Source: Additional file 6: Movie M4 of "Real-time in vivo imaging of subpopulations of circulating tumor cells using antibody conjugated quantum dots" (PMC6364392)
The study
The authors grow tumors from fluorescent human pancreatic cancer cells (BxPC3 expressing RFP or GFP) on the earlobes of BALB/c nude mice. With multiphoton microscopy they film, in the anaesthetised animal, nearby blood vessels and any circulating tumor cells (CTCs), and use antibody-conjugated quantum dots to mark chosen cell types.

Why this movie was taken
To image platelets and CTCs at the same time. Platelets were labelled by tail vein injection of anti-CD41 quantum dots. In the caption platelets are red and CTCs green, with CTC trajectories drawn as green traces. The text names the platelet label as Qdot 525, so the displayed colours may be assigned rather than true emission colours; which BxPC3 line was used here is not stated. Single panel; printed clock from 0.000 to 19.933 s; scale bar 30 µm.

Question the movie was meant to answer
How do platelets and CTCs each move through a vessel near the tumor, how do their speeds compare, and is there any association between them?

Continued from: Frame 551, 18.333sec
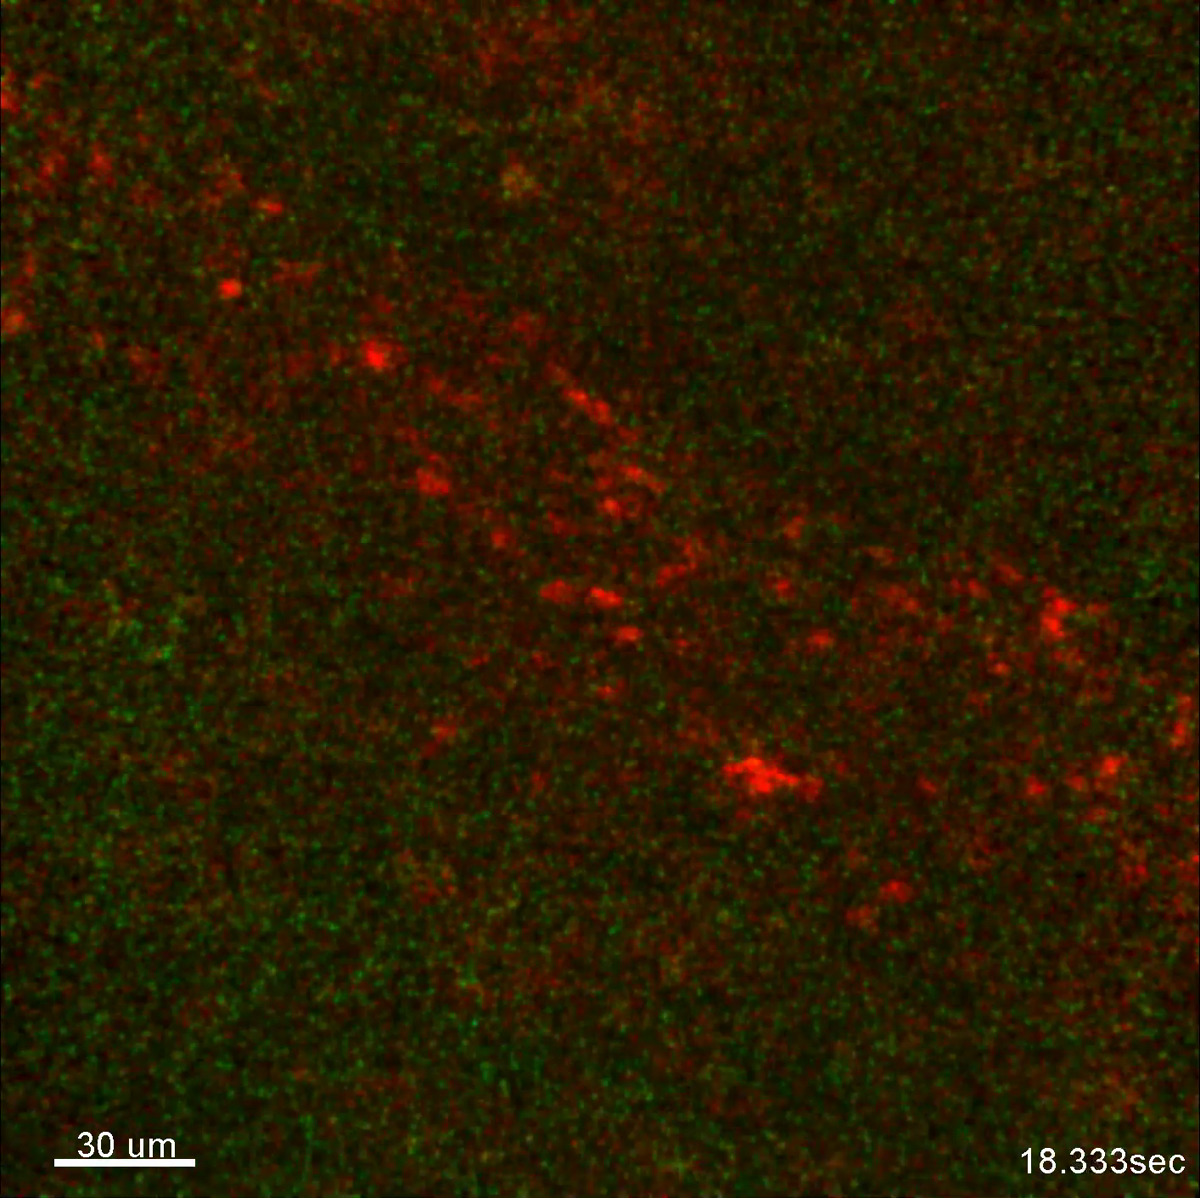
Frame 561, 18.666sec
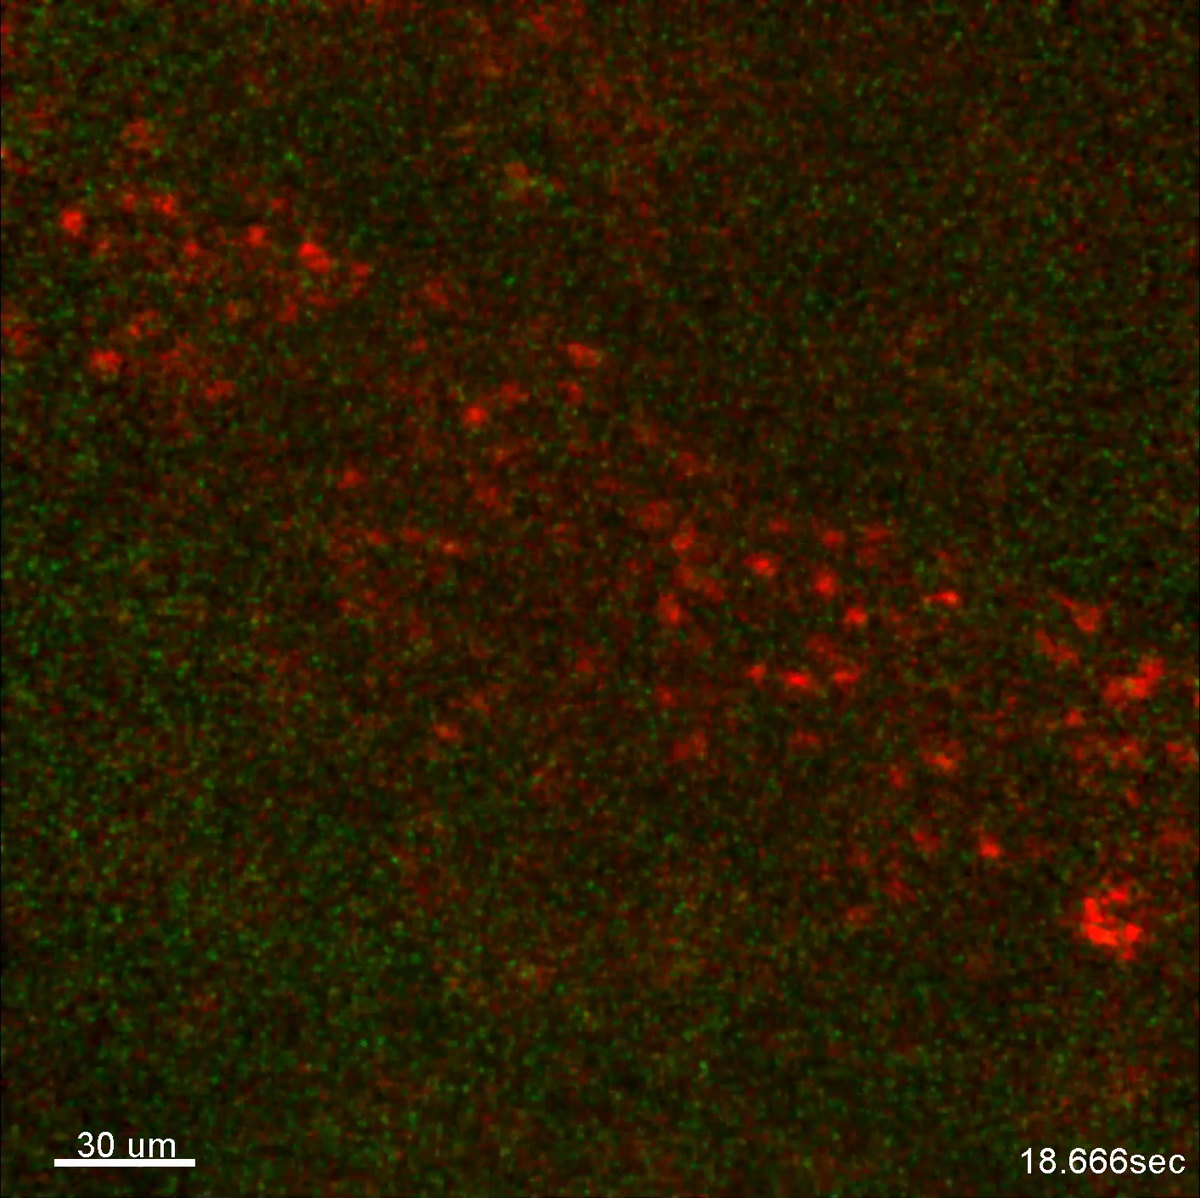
The large CD41-positive body rides a fourth flow surge along the lower margin, and its gapped ring returns. It averages about 240 µm/s: roughly 150-190 until 18.43 s, near 380 between 18.50 and 18.57 s, then about 150-230. A platelet near the upper margin also slows after the surge, from about 255 to 150 µm/s. Another surge about 0.2 s after the last strengthens the heartbeat explanation.

The body flattens to a bar about 15 µm long, becomes blocky, then opens into a broken ring about 13 by 17 µm around a dark centre. A cohesive, flat or cup-shaped group of platelets tumbling in shear could alternate between these views. The ring's return weakens my preference for a loosely joined aggregate and makes a platelet-coated cell plausible again, though its core shows no tumor-cell signal and no CTC is marked.

The neighbour it met cannot be separated from it, so binding remains unresolved. The two platelets in the side venule stay within about 1 µm, again as expected while its flow is stalled.

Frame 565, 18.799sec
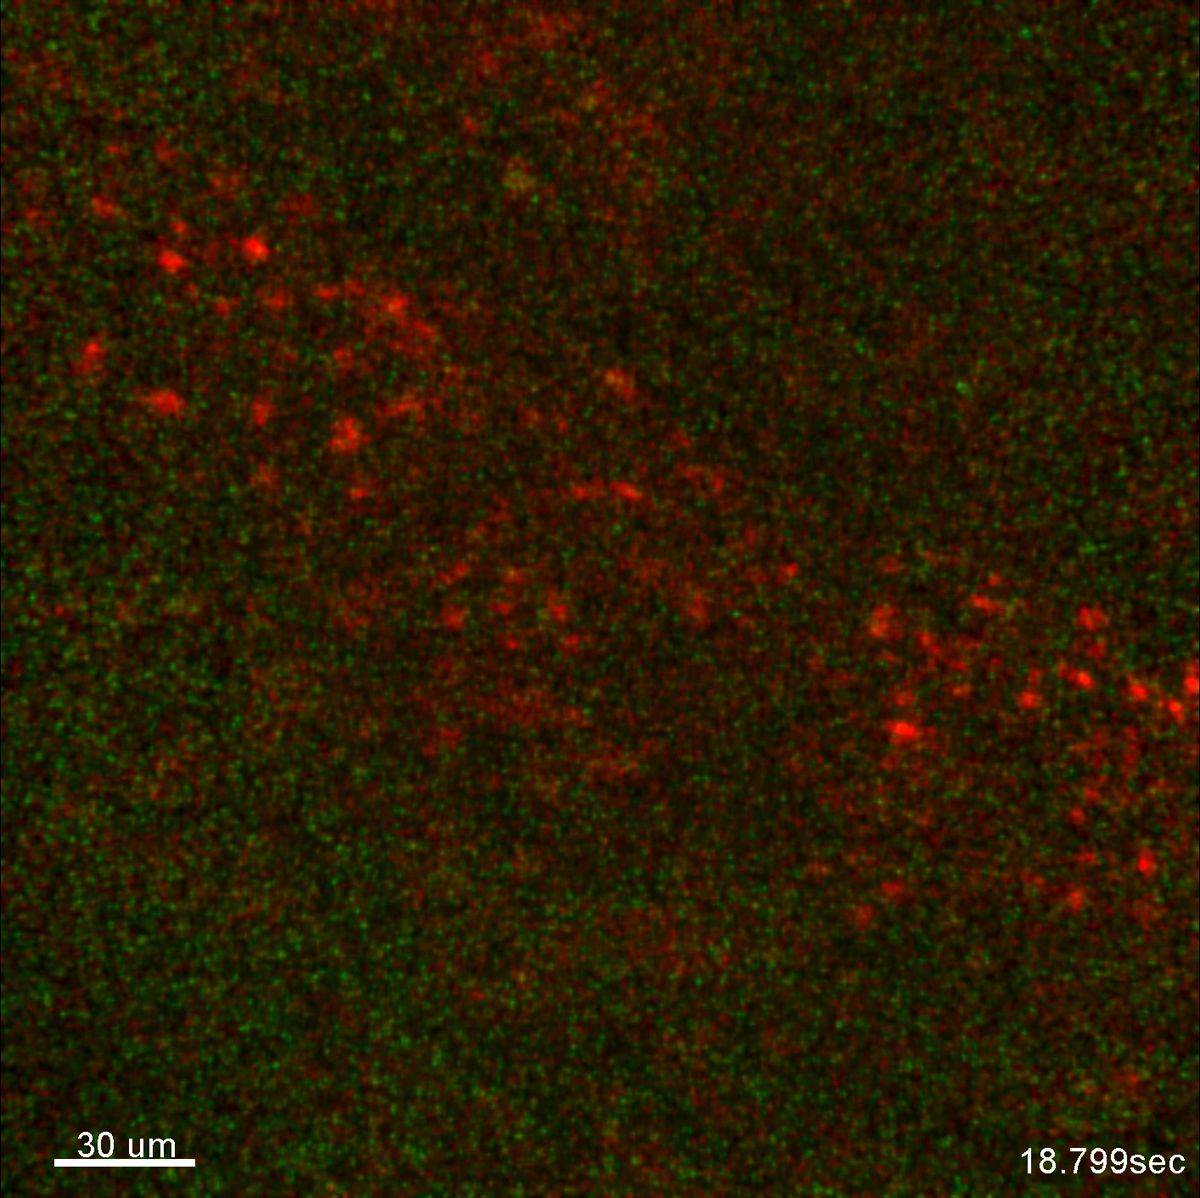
A fifth flow surge carries the large CD41-positive body out of view still moving, so it crossed the whole field without arresting. It travels at roughly 370 µm/s until 18.73 s and is gone by 18.77 s. Its ring breaks into a spotted cluster before the view cuts it off, with no tumor-cell signal. Aggregate and platelet-coated cell remain open, as does binding to the neighbour it met.

Three platelets, at the upstream upper margin, in mid-stream and nearer the lower margin, share this surge. They move at roughly 180-270 µm/s until 18.73 s, fall to about 90-120, then the first two recover slightly. Surges about 0.2 s apart from 17.9 to 18.7 s now make the heartbeat the strong favourite.

The two platelets in the side venule again stay within about 1 µm. They are sheltered from the pulse in the main stream, and nothing here requires a tether. No CTC is marked.

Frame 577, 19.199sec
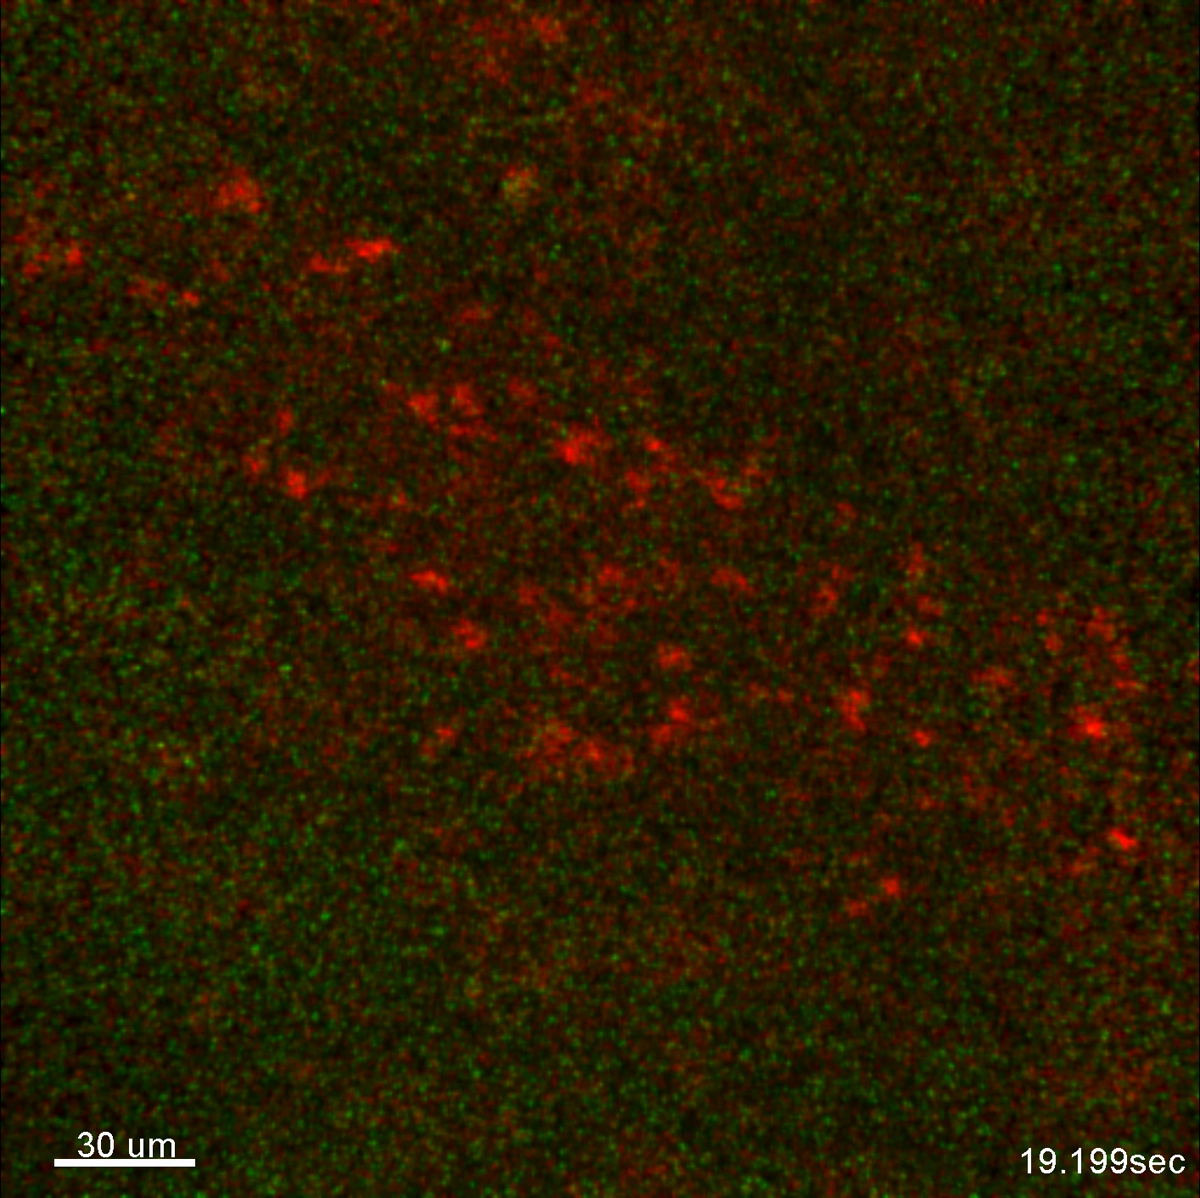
The heartbeat drives two more flow surges through the platelets, and their size depends on each cell's place in the stream. A mid-stream platelet averages about 225 µm/s, jumps to about 420 between 18.87 and 18.93 s, falls to 190-225, then surges to about 470 between 19.07 and 19.13 s. This extends the rhythm of about five beats per second. A platelet at the upstream upper margin shares the second surge, rising from about 70 to 190 µm/s before slowing again.

Near the lower margin, another platelet shows both pulses but advances only about 33 µm in 0.4 s, with peaks of 110-130 and lulls of 50-75 µm/s. Because it keeps moving, wall drag explains its pace without adhesion, and other slow bodies near the margins need not have been sticking.

Of the two resting platelets in the side venule, one holds within about 1 µm and the other ends about 2 µm away. That small creep suits stalled flow better than firm adhesion. No CTC is marked, so association remains untested.

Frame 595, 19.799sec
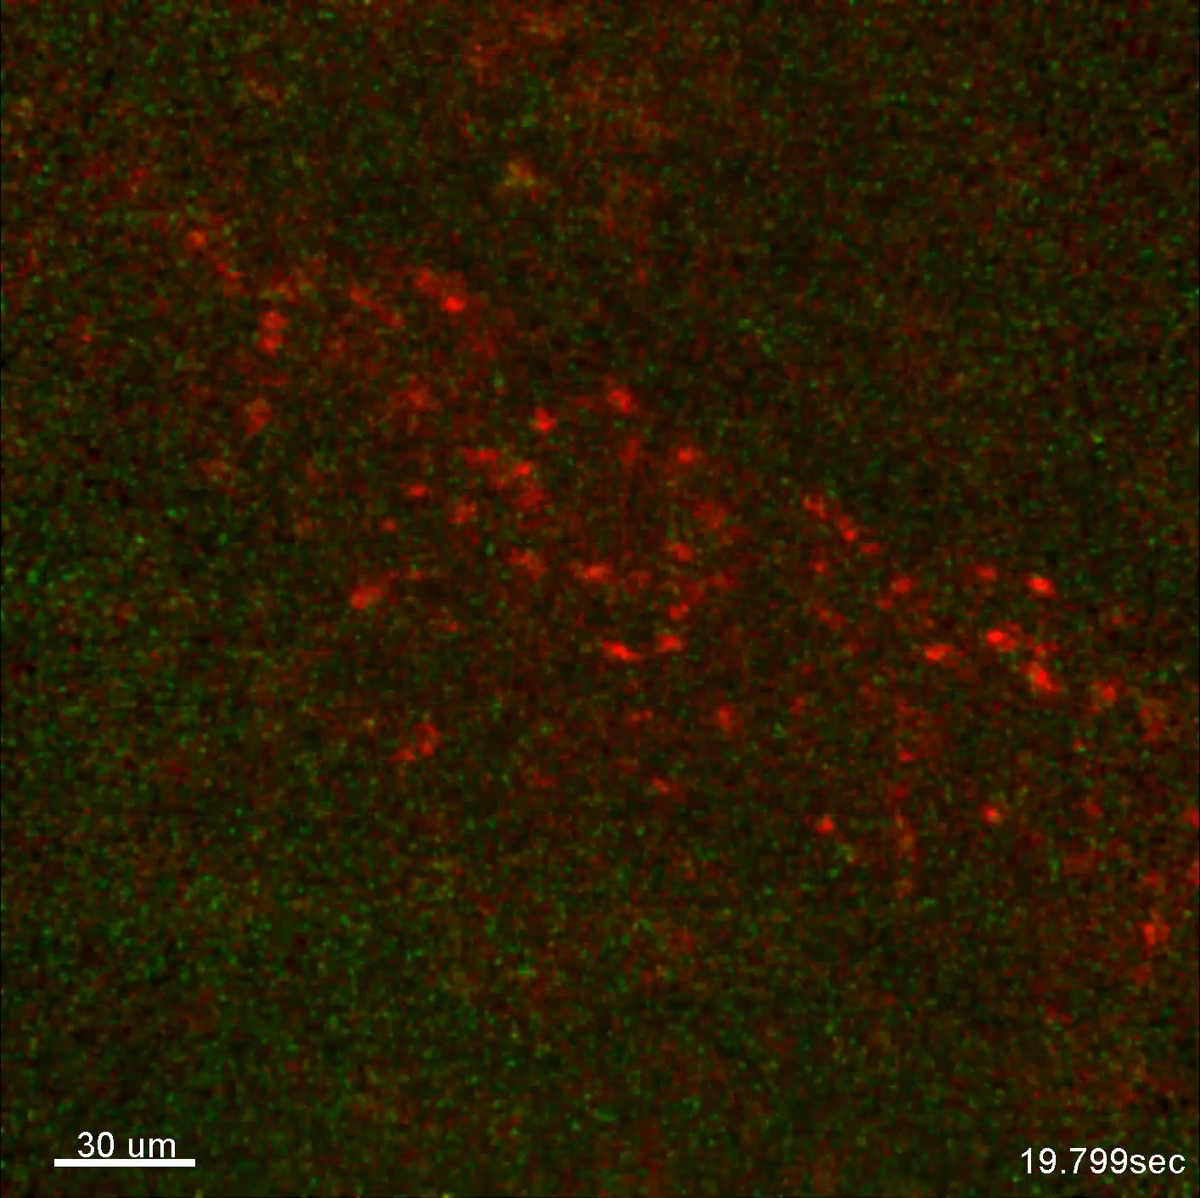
Another large surge sweeps the whole stream between about 19.63 and 19.77 s, and it empties the side venule. Mid-stream platelets reach roughly 700-900 µm/s, well above the heartbeat pulses, and the surge falls about 2.4 s after the one near 17.3 s, so a slow breath remains the likeliest driver. The two resting platelets beyond the lower margin keep their sites until just before it, then are carried off upstream together; by 19.80 s neither is at its site. Renewed flow moved them, so no reversible tether is needed.

Before the surge, wall drag still sorts the platelets by position. Along the upper margin they mostly creep at about 35-70 µm/s, while an oblique row of three deeper in the stream covers about 15 µm by 19.30 s, then 10-11 µm in the next 0.1 s, or roughly 150 then 105 µm/s. The row keeps its order and rough spacing, as separate cells in neighbouring streamlines can over so short a time, so it need not be an aggregate.

A bright, gapped clump about 8 µm across at 19.70 s has no clear match 0.1 s later, as expected at these speeds. No CTC is marked, leaving association untested.

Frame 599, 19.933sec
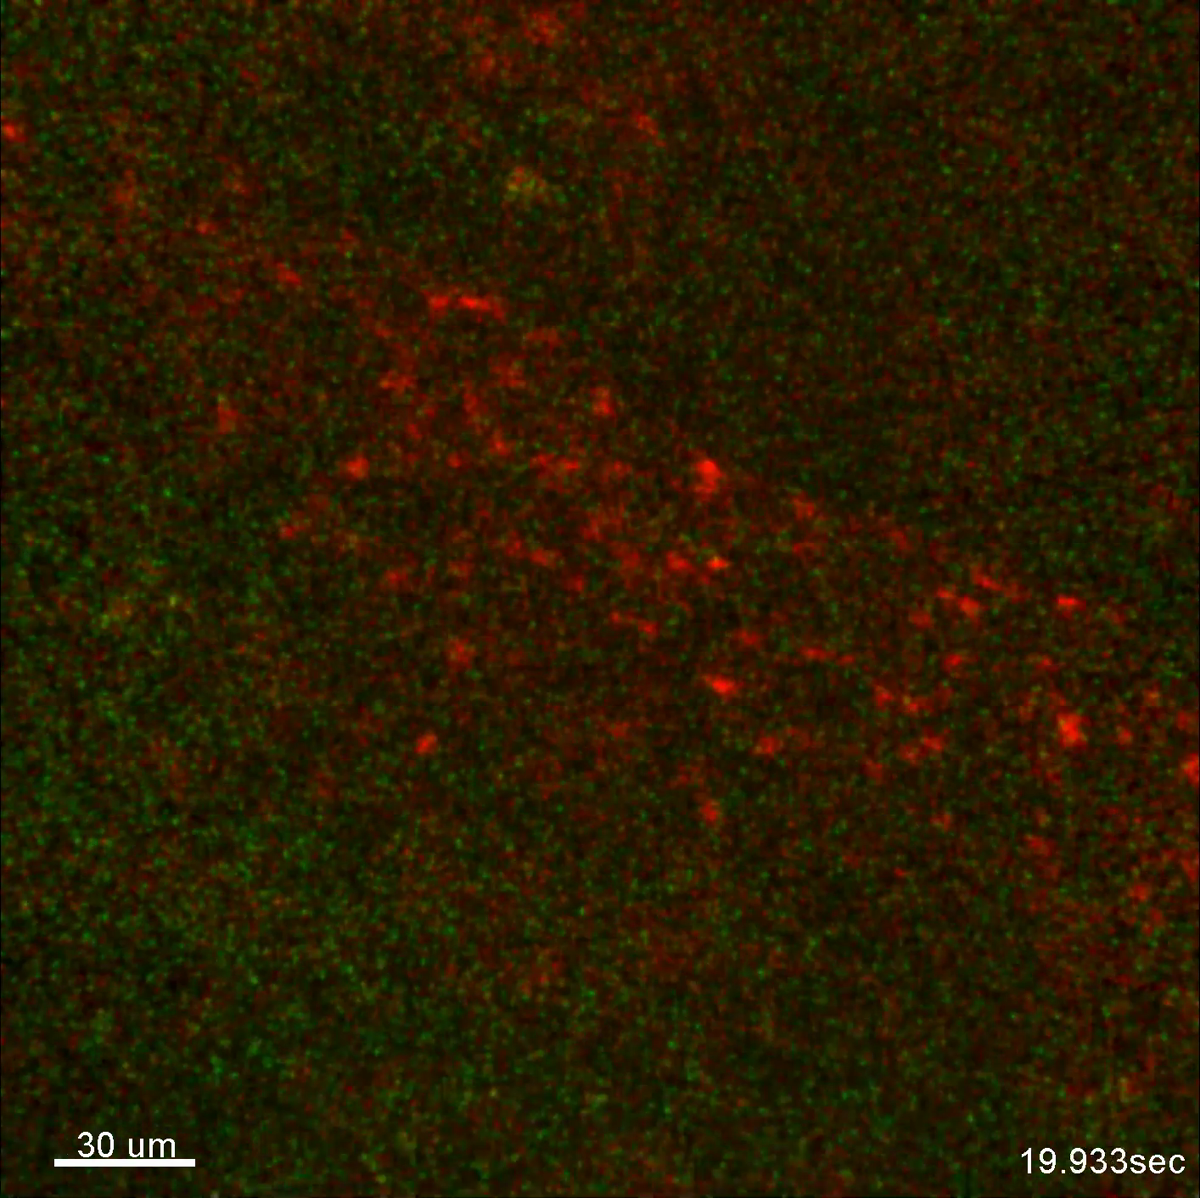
The side venule beyond the lower margin carries blood the other way. One platelet, probably one of the two just swept off their resting sites, runs about 25 µm upstream, slowing from roughly 250 to 60 µm/s as two mid-stream platelets moving forward fall from about 215 to 130-150, then reach 165-180. Both channels therefore slow together as the surge fades. An earlier platelet followed this route and turned into the main stream, so the side vessel probably drains there.

In the other narrow vessel farther upstream, a CD41 spot holds within about 1-2 µm beside the site occupied since about 6.7 s. Surges that moved every platelet in the side venule left that site occupied, so it is the best evidence for adhesion here. A short bright row at the upper margin creeps at only about 25 µm/s, from wall drag or weak contacts.

A CD41-positive clump about 10 µm across forms from or follows two close platelets, reaches roughly 450 µm/s, and leaves still moving. It shows no clear tumor-cell signal.

No CTC is marked. Across the movie, twelve short CTC runs, probably from about eight cells, show transport at the speed of the surrounding platelets and no lasting association.

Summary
Blood near the BxPC3 tumor carries anti-CD41-labelled platelets along a vessel about 65 µm wide, probably a venule, mostly as separate cells. Two rhythms drive them. Quick pulses at about five per second run through the whole movie, close to heart rates of 309-330 per minute reported in mice under ketamine-xylazine (PMC13104790). Larger surges, reaching roughly 700-900 µm/s in mid-stream, come about every 2.4 s (near 0.25, 2.7, 5.1, 7.4, 9.9, 12.4, 15.0, 17.4 and 19.7 s). The surrounding tissue jerks by about half a micrometre just before them, which suggests slow breaths. Between surges, typical platelet speeds are about 130 µm/s near the upper wall and 250 µm/s in mid-stream. CTCs are marked in twelve short runs between 0.10 and 10.90 s, probably about eight cells. A small side venule beyond the lower margin runs the opposite way: its platelets park, step forward with each large surge, and one is seen to join the main stream. Large CD41-positive bodies pass from 9.1 to 12.2 s and from 17.63 to 18.77 s without arresting. No growing thrombus is seen.

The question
The movie answers well on speed. Over 57 single-frame steps, the marked CTCs average about 200 µm/s (median 170) and the platelets around them at the same moments also about 200 µm/s (median 155). The two rise and fall together, so a CTC that runs at 100-150 µm/s between pulses reaches 600-730 µm/s in a large surge. Nothing suggests that CTCs roll, lag or lead. On association the evidence is negative: platelet signal 3-10 µm from the CTC centres is no higher than at the same places a quarter of a second earlier or later, whereas the large CD41-positive bodies stand out clearly by the same comparison. One CTC passed about 9 µm from such a body at 10.1 s and outran it. Two limits remain. Platelets directly under the 3 µm markers would be hidden, and the tumor-cell channel shows no cell-sized signal around the marks, so their identity as CTCs rests on the authors' tracking.

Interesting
1. The 16 µm body at 17.63-18.77 s alternates between ring, bar and spotted disc. It could be a tumbling aggregate, a leukocyte or CTC carrying platelets, or a megakaryocyte. I am confident it is CD41-positive and moving, but unsure of its identity. Labelling CD45, nuclei and GPIbβ, with a bright tumor reporter, would help separate these.

2. The side venule nearly stalls between surges, while its platelets still swing with the heartbeat near its mouth. Breathing that periodically lowers venous pressure could restart it, as could slow vasomotion; about 25 breaths per minute is slow for an anaesthetised mouse, for which spontaneous rates near 90-160 are typical (PMC7317444). My confidence is high for the stop-and-go flow, moderate for breathing. ECG and respiration traces recorded with the movie would settle it.

3. In another narrow vessel, a faint CD41 spot stays within 1-2 µm from about 6.7 s and a second stops beside it from 15.45 to 19.7 s. Adhesion to activated endothelium is fairly likely; a fragment trapped in a narrow lumen is possible. Endothelial and von Willebrand factor labels, with GPIbα blockade, would test this.

